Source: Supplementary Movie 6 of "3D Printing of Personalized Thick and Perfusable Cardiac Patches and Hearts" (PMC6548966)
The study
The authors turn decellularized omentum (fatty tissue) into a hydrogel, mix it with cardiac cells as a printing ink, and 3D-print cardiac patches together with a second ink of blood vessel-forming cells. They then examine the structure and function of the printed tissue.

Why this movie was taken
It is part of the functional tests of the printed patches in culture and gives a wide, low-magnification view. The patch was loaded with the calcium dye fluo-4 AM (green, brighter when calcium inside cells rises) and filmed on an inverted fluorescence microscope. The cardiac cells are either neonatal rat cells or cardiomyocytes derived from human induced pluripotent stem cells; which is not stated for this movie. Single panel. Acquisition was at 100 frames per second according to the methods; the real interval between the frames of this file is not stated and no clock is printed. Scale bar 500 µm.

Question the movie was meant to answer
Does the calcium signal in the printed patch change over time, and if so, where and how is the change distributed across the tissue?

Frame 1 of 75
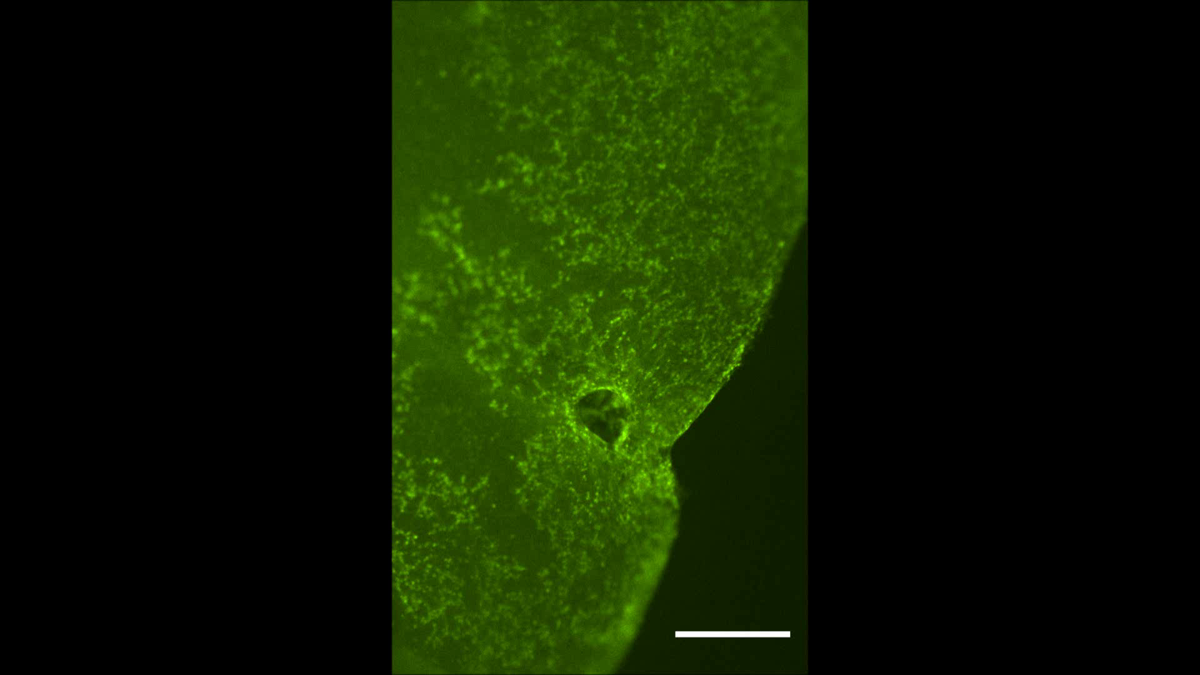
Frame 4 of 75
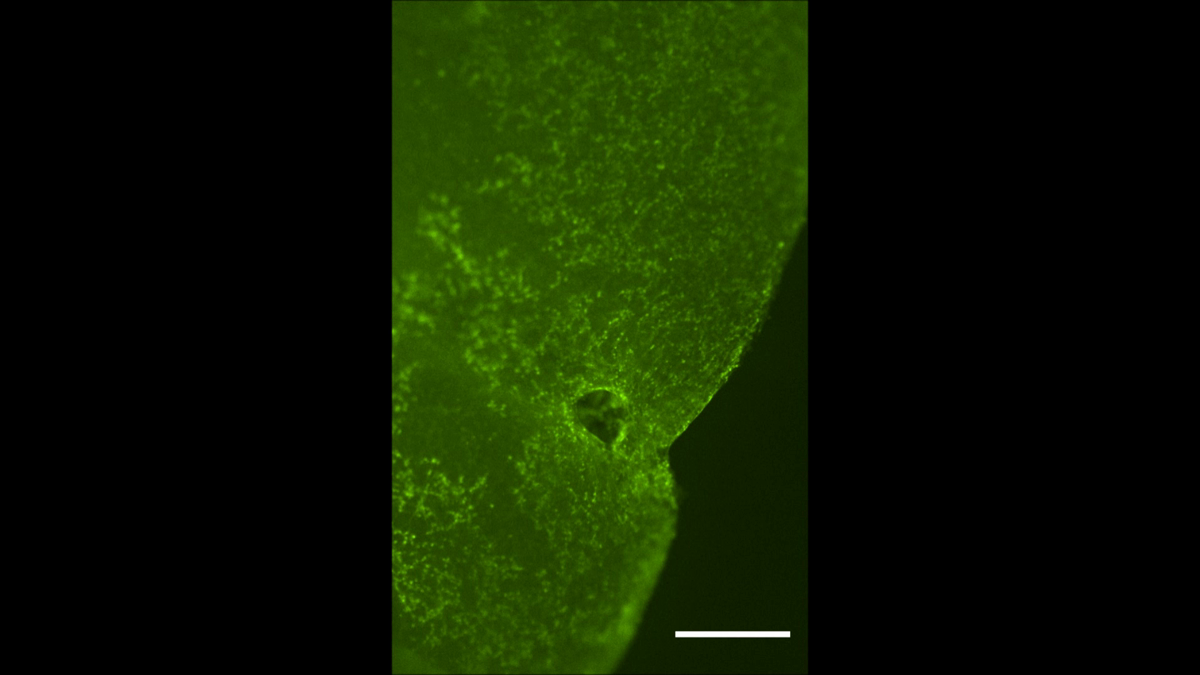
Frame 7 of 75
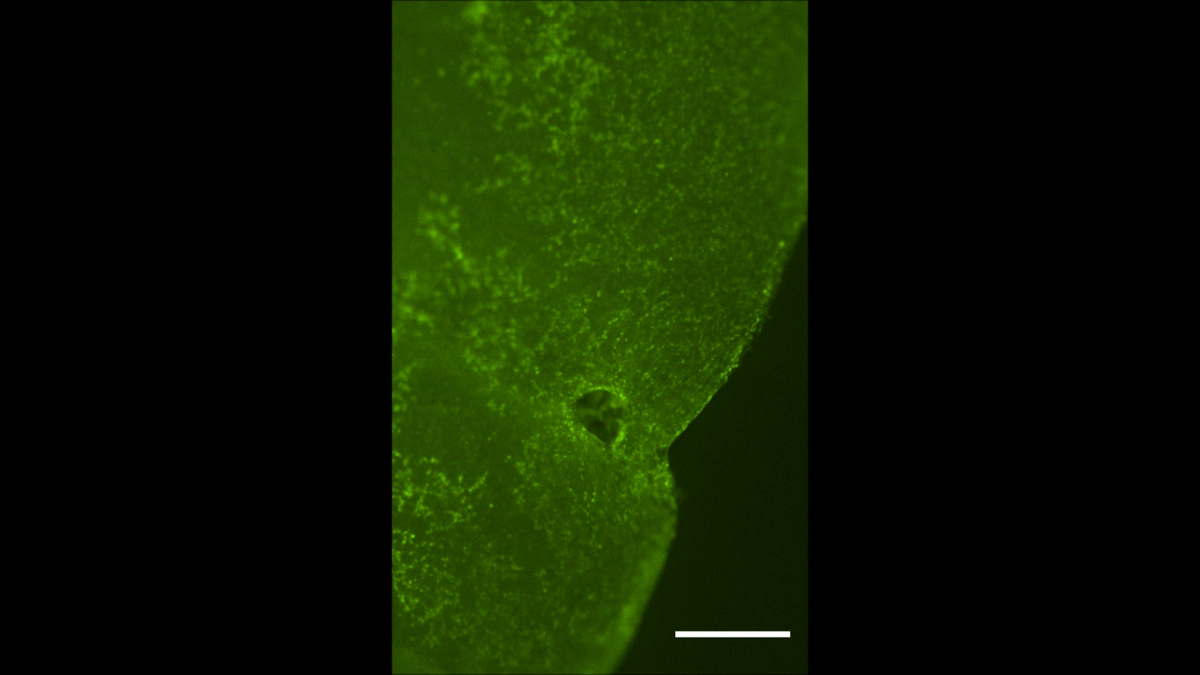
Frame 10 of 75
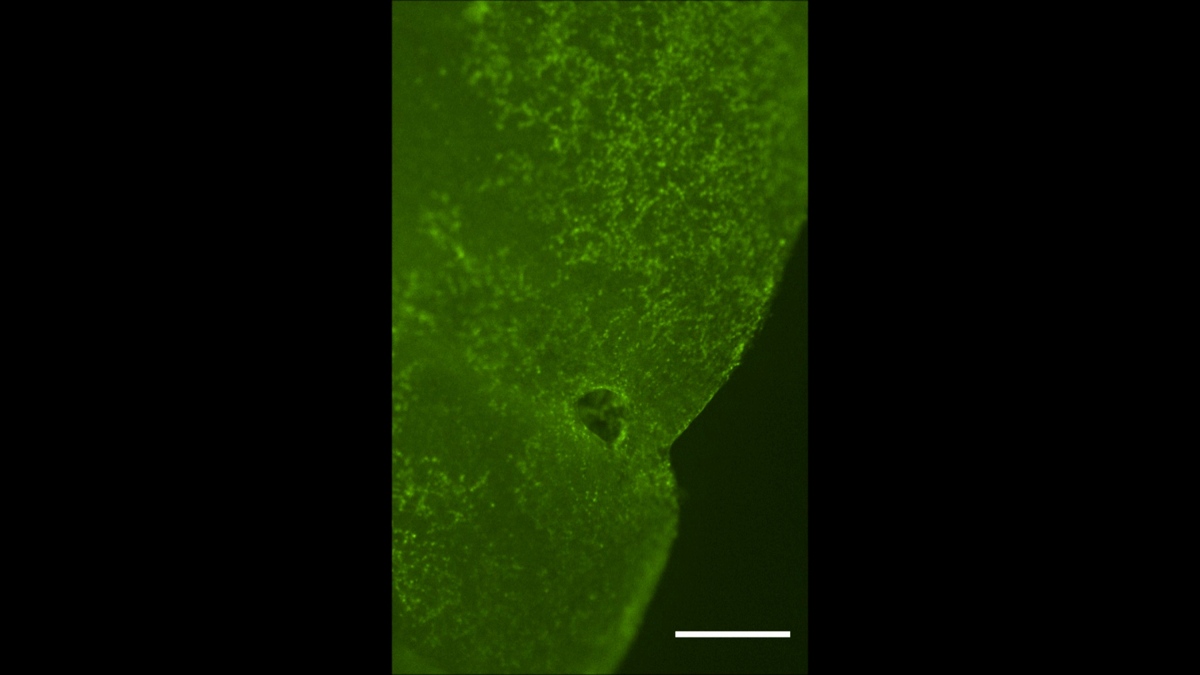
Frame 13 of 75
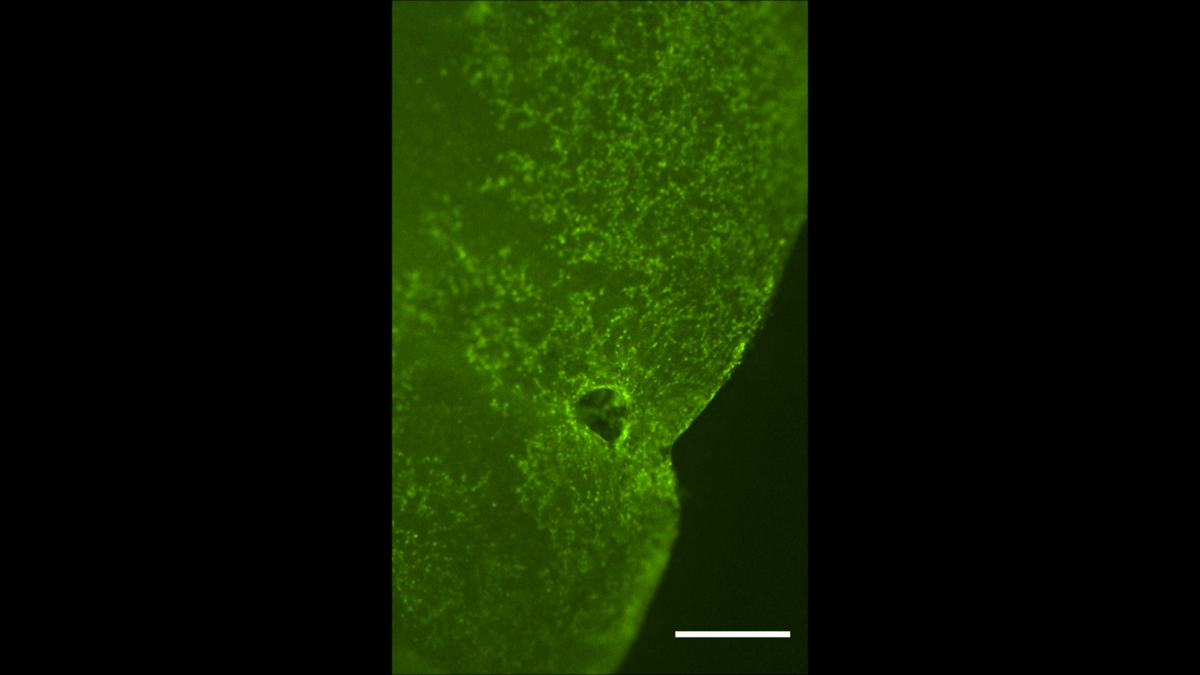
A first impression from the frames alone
The beat slows from about 15 to 21 to more than 30 frames, then stays silent. Calcium fronts enter at the same place near frames 6, 21 and 42, and none follows by frame 75. The uneven frame spacing noted earlier repeats too quickly to create this lengthening. Inference: a slowing or irregular spontaneous pacemaker, or intermittent exit block outside the field. Fixed-rate pacing with every beat captured fits poorly, and one simple dropped beat does not fit the 21-frame interval. The background does not mention an unsteady rhythm.

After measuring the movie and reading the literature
Beats in one printed heart patch slow, stop
In one recording of a printed heart patch, three calcium waves enter at the same place, the second gap is longer than the first and no fourth wave follows, which is ordinary for heart cells beating on their own; the cause was not tested and the source lies outside the view.

The tests that would settle the cause cannot be run here: there is no stimulation log, no clock, and the source lies outside the view. What follows is one recording with three complete beats.

Calcium waves sweep down from one spot at the upper left in 3 of 3 beats. They enter at corrected frames 4.9, 20.0 and 41.6; the median intervals over 1883 blocks are 15.3 and 21.1 frames, and nothing enters in the last 33. The movie opens on a decaying transient whose timing implies an unseen earlier beat about 15 frames before the first. So one of two measured intervals is lengthened, and a cut-off wait is longer still. The first reader's observation holds, but "slowing" rests on few events.

The uneven frame spacing is real but repeats every three frames and cannot stretch an interval. The tissue also behaves as though it had rested longer: before the third beat its baseline is lower, and that beat is about 15% larger and spreads faster. The silence is not loss of signal. A 2-level injected step was seen in 30 of 30 blocks, against real beats of 18-21 levels; steps of 1 level would be missed.

No stimulation is described in the passages I found, and successive waves follow the same path (map correlation 0.997 or more). This fits one unsteady spontaneous source. Such behaviour is ordinary: rat engineered heart tissue beats in bursts followed by tens of seconds of rest (PMC4160570), and cultured heart cells vary from beat to beat with occasional long pauses (PMC9541716; PMC4452796). The pattern is absent in the one independent calcium movie, Movie 5, which beats regularly; Movie 7 is a crop of this recording.

One measurement speaks against a simple stop. Local strain shortens in 3 of 3 beats and only relaxes in the silence, so the tissue in view did not contract. But the whole field still moved right by 3.3 pixels between frames 58 and 68, as much as in a beat, and partly returned, with about half the usual rotation; the Movie 7 crop shows the same motion. Tissue beyond the view may have contracted while its wave failed to enter. Against that, the earlier long gap shows no extra cycle, and recoil, fluid motion or stage sway would look alike. I give this reading one chance in five.

The paper plots a regular rhythm from a different field (Figure 4j) and does not mention this one. The finding is a sound observation of a familiar kind; its cause is untested.

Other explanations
1. Tissue outside the field still beats but the wave fails to enter (exit or conduction block). About 20%. For: a shift and rotation at frames 58-75 without local shortening or calcium, in the same direction and of similar size as in beats; shift onsets near frames 7, 22, 41, 58 are about 15, 19, 17 apart. Against: 1 event in 1 silence; 0 of 1 clear extra cycle in the gap before beat 3; rotation is only about half of a beat's; strain keeps lengthening, so passive recoil may contribute; medium flow or stage sway has no fixed landmark to test it against.
2. Pacing with lost capture, or pacing switched off and one escape beat. About 15%. For: two near-equal intervals come first (one inferred), and Movie 5 is regular. Against: none described; the third wave uses the same entry and path.
3. Regular source with one dropped beat. Under 3%: 21.1/15.3 = 1.38, not 2. A hidden source near 5.1 frames with 3:1 then 4:1 conduction would fit but is ad hoc.
4. Frame-rate, repeat or splice artefact. Under 5%: period-3 steps cannot stretch an interval, there are no exact repeats, and baseline, amplitude and spread behave as a longer rest. Without original timestamps it is not fully excluded.
5. Bleaching, focus loss or dye failure hiding later beats. Under 2%: beat 3 has the largest amplitude and strain independently shows no local contraction afterwards.

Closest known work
Nearest: PMC4160570 (opened). Rat engineered heart tissue in 50 nM epinephrine beats in bursts of 4.4-4.6 Hz for 8-10 s, then 30-40 s of inactivity. Same: a run, then silence. Differs: contraction readout, fibrin tissue, many bursts, known time base.
PMC9541716 (opened): murine cultures with widely varying intervals and an isolated 6.07 s pause. Differs: its source often moved; here it is fixed in 3 of 3 beats.
PMC4452796 (opened): neonatal rat monolayers, at least one pause over 3 s in 5-24% of samples. Differs: flat cultures.
PMC6864514 (opened): source-sink mismatch, exit pathways, and often arrhythmic spontaneous activity in rat monolayers.
What is left as new: only that this printed omentum-gel patch does it, and one calcium-silent, strain-free shift of unknown cause.

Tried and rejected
Frame repeats: none found. Movie 7 as replicate: rejected, same recording. Local aborted calcium events in the silence: none above about 1.5-2 levels; smaller ones would be missed, and the first hits were the moving tissue edge. Absolute rate: not assigned. At 100 source frames/s with 5:3 thinning the first interval would be about 0.25 s; at 15 file frames/s about 1 s; nothing on file decides. Two scripts failed and were rerun.

